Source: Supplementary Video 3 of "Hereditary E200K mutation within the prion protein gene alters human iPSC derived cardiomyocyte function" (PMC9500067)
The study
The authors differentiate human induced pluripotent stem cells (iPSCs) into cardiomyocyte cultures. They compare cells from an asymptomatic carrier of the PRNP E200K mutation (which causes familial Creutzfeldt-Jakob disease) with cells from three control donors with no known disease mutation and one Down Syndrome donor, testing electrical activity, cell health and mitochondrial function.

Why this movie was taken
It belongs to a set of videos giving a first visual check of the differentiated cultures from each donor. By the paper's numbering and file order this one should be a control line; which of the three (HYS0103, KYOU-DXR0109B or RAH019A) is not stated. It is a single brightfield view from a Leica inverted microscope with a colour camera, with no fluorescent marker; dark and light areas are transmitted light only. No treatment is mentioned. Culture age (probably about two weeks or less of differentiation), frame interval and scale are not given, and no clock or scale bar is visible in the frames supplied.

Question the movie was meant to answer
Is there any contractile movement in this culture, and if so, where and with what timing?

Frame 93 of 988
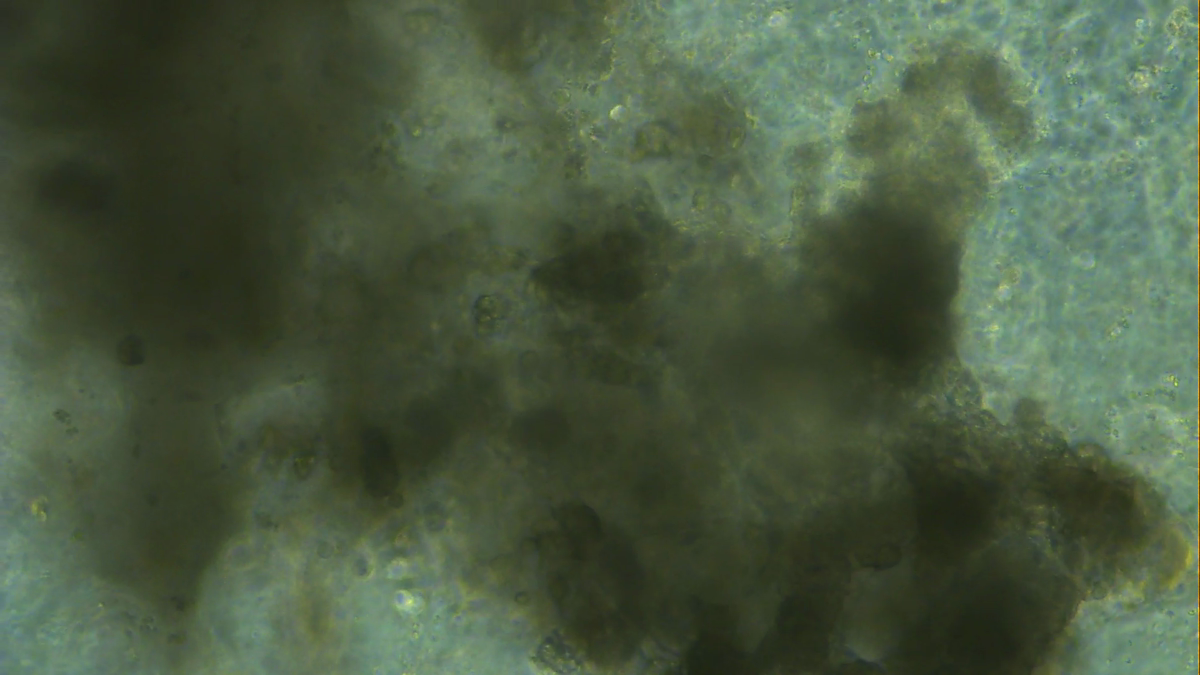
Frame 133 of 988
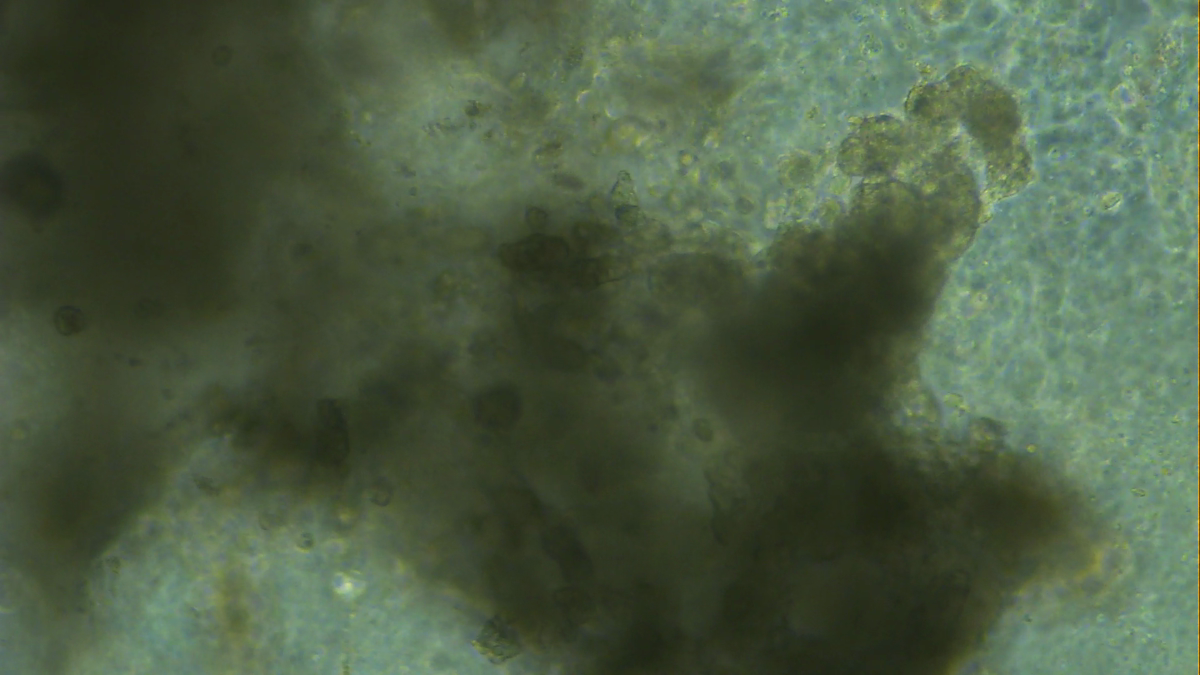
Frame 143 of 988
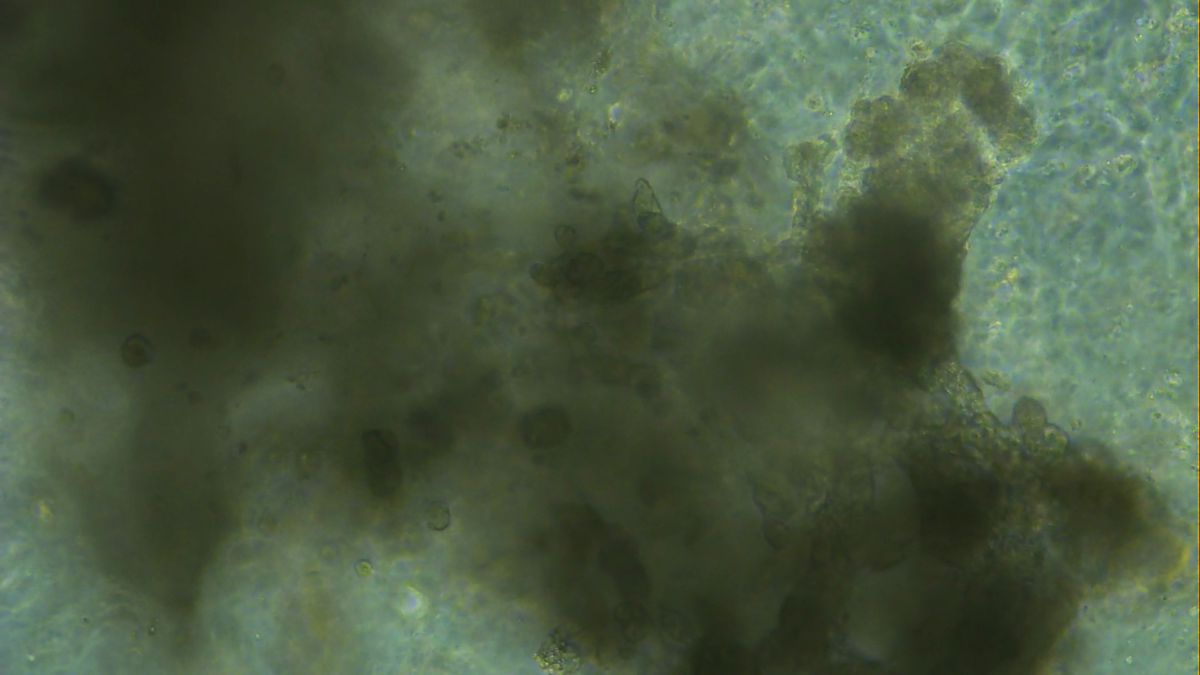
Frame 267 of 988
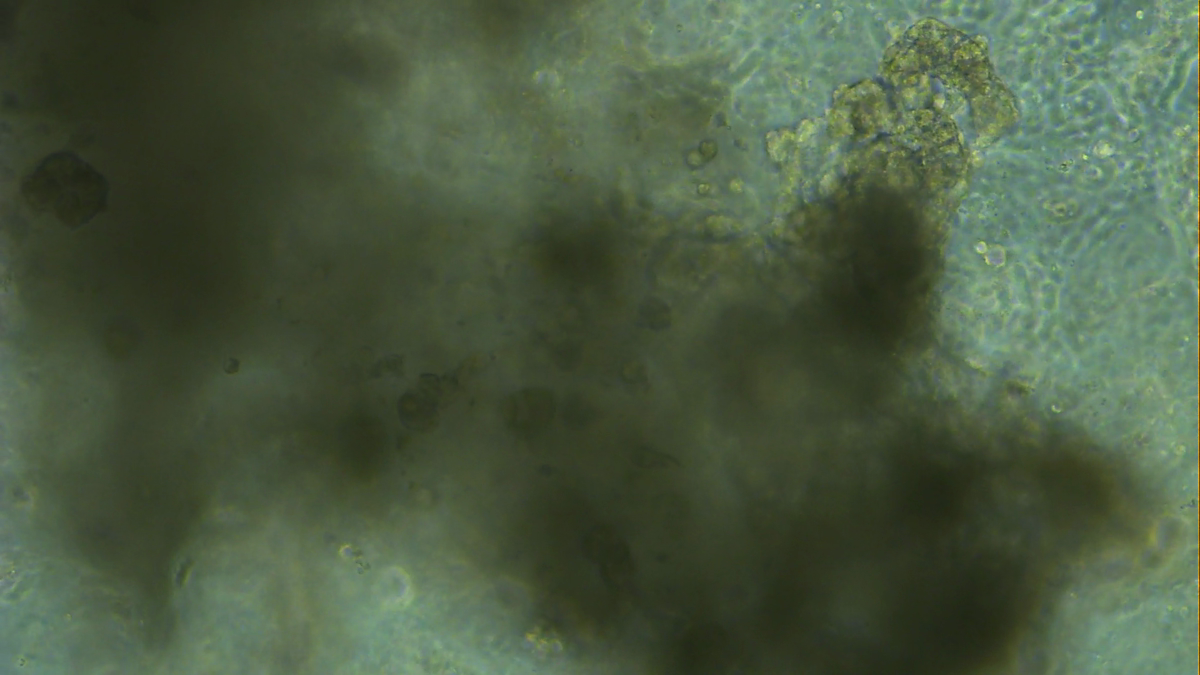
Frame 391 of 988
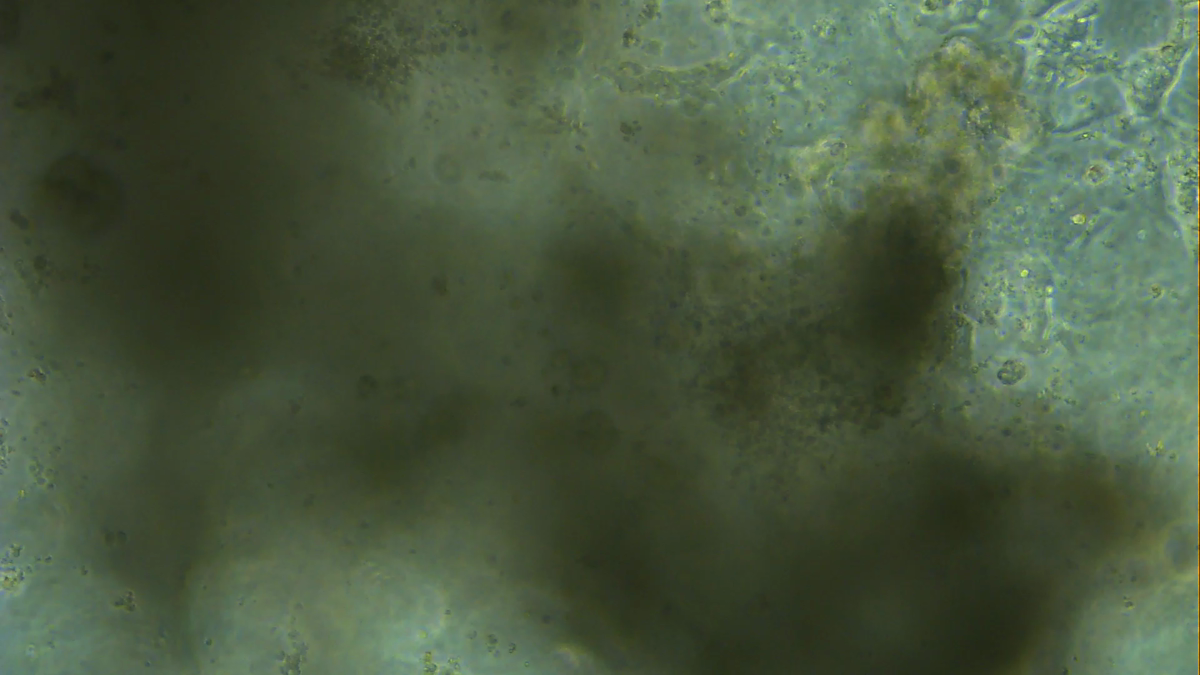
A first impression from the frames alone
Bouts of strong beats recur about every 250 frames, as two free-running rhythms would predict. Seen: strong beats come two beats apart in bouts (84 and 134; 359 and 409; 583 and 633; 809, 859 and probably 909). The midpoints of the first beat pair in each bout are about 275, 224 and 251 frames apart. Slow shared shifts logged between frames 173 and 908 average roughly 46 frames apart, assuming several unlogged ones. Inference: an independent rhythm of about 45.5 frames beside a 25-frame beat would realign roughly every 250 frames, matching the bouts without calcium alternans. Some logged intervals lengthen toward 50 frames near strong beats and shorten to about 44 between them, which could mean weak phase-pulling, but shift times are only good to several frames.

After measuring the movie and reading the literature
Two separate heartbeats share one tissue clump
In one movie of control human heart cells, a regular fast beat and a slower, uneven twitch move the same tissue, and all 10 unusually strong beats fell within 6 frames of a twitch, with no fixed 250-frame cycle.

The movie shows a clump of beating control heart cells (line ACS1023). The first reader saw strong beats in pairs, about 250 frames apart, and proposed two free-running rhythms. The strong beats are real and two contraction trains are well supported. The 250-frame law is not.

What is missing comes first. Nothing electrical was recorded, and no second recording of this line was found, so separate pacemakers remain an inference from one movie. Five other movies show no such pattern (0 of 5).

Tracking found 10 strong beats, 9 of them listed. The motion splits into a fast beat every 25.0 frames, steady to about 0.4 frame around a slow drift, and 20 discrete twitches that pull most of the field up and left. All 10 strong beats lie within 5.5 frames of a twitch. A stage knock is unlikely where the surrounding layer could be tracked (frames 150-480), but this could not be checked elsewhere.

Together the trains reproduce 93.5% of the tracked motion, against 50% with the twitch times reversed. With seven coincidences left out of the fit, the sum still predicts them (R2 0.74-0.95). It is not exact: 6 of 7 are deeper than the sum in all four patches, and some neighbouring beats subtract poorly. Twitches fall across the fast cycle, and 6 of 19 twitch intervals hold one or three fast beats, so strict alternation or 2:1 block fails. The apparent alternation in frames 155-340 mostly reflects twitches arriving 49-50 frames apart.

The slow train is not a 45.5-frame clock. Its intervals run from 38.5 to 60 frames, and only 5 of 19 are within 1.5 frames of 45.25. A constant period explains 65%. After frame 633 intervals of 56-60 reverse the slip, so the last bout is reached from the other side. Three similar gaps came from a wandering train.

Independence is not proved. Interval and phase are unrelated (p=0.86), but a 4-frame effect would be found only 27% of the time. Three successive intervals near two fast beats (p=0.061) and serial correlation (p=0.056) hint at weak coupling. I put two trains at 90% and nearly independent pacemakers at 65%.

The paper uses the file only to show beating; its control electrode trace is regular. Two such rhythms merged on one electrode might raise its irregularity score, which is untested. The nearest opened paper already reports regular and independent irregular clusters side by side. What is left is one case of both in a single moving mass.

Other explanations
1. Alternans of one rhythm: about 3%. For: frames 155-340 look alternating in the raw trace; coincident beats exceed the sum. Against: exact two-beat pattern 41%; alternation not significant after subtraction (p=0.16-0.31 in 3 patches); 6 of 19 intervals are not two beats.
2. One pacemaker with variable exit block into a second region: about 10%. For: 13 of 19 twitch intervals hold two fast beats; three-interval run near 50. Against: twitches at all phases; 6 of 19 intervals hold one or three beats; such a run arises by shuffling in 6%.
3. Two pacemakers with weak phase-pulling: about 20%. For: same run, serial correlation 0.33 (p=0.056). Against: no interval-phase relation; underpowered.
4. Two strictly periodic oscillators, as proposed: under 5%. For: spectral peak 45.1; most intervals between 364 and 633 near 45. Against: 65% against 93.5% explained; 56-60-frame intervals after 633. Free event times have more parameters, but reversed times reach only 50%.
5. Stage shake, focus turning or video coding: about 4%. For: focus is turned throughout; background is not trackable in much of the movie; other movies show coding blips every 30 frames. Against: background flat in 150-480; repeatable twitch of tens of px; non-uniform map.
6. Passive pull from contracting tissue outside the view: compatible with the best explanation; untested, and concerns only where the second source lies.

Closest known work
Nearest opened: PMC13405318: label-free brightfield beating clusters form local synchronous subgroups, and rhythm-unstable clusters act as relatively independent units. Same: a regular and an irregular unit in one culture. Differs: spatially separate clusters. Left as new: two trains summed and separated in one moving mass, in one movie.
PMC12900431 (opened): phase response curves of human iPSC-cardiomyocyte spheroids and modulated parasystole in patients. Same: competing pacemakers. Differs: light pulses drive the spheroid; here both rhythms are spontaneous and no phase shift was detected, at low power.
PMC8920264 (opened): pacemaker site moves between consecutive beats in 2D cultures. Differs: one site at a time.
PMC10643565 (opened): brightfield contractility of 3D clusters; passages read report no dual rhythm.
Abstracts only: PMC8178324 and PMC8313529 (clusters synchronise or cooperate); PMC12666964 (clinical parasystole with variable coupling and fusion beats).

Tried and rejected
Whole-frame difference as a rhythm measure: mixed with focus changes. First tracking script failed on a library argument; rerun. Constant slow period: 65%. Exact two-beat pattern: 41%; reversed twitch times: 50%. Phase-locking, interval-phase relation, serial correlation and run of 50s: p=0.62, 0.86, 0.056, 0.061, with a power check for the interval-phase test. Alternation after subtraction: not significant in three patches. Second rhythm in other movies: 0 of 5. Frame rate: movie file not available. Second residual component (8%) not interpreted. Differences between fast and slow motion maps described only, not tested statistically.

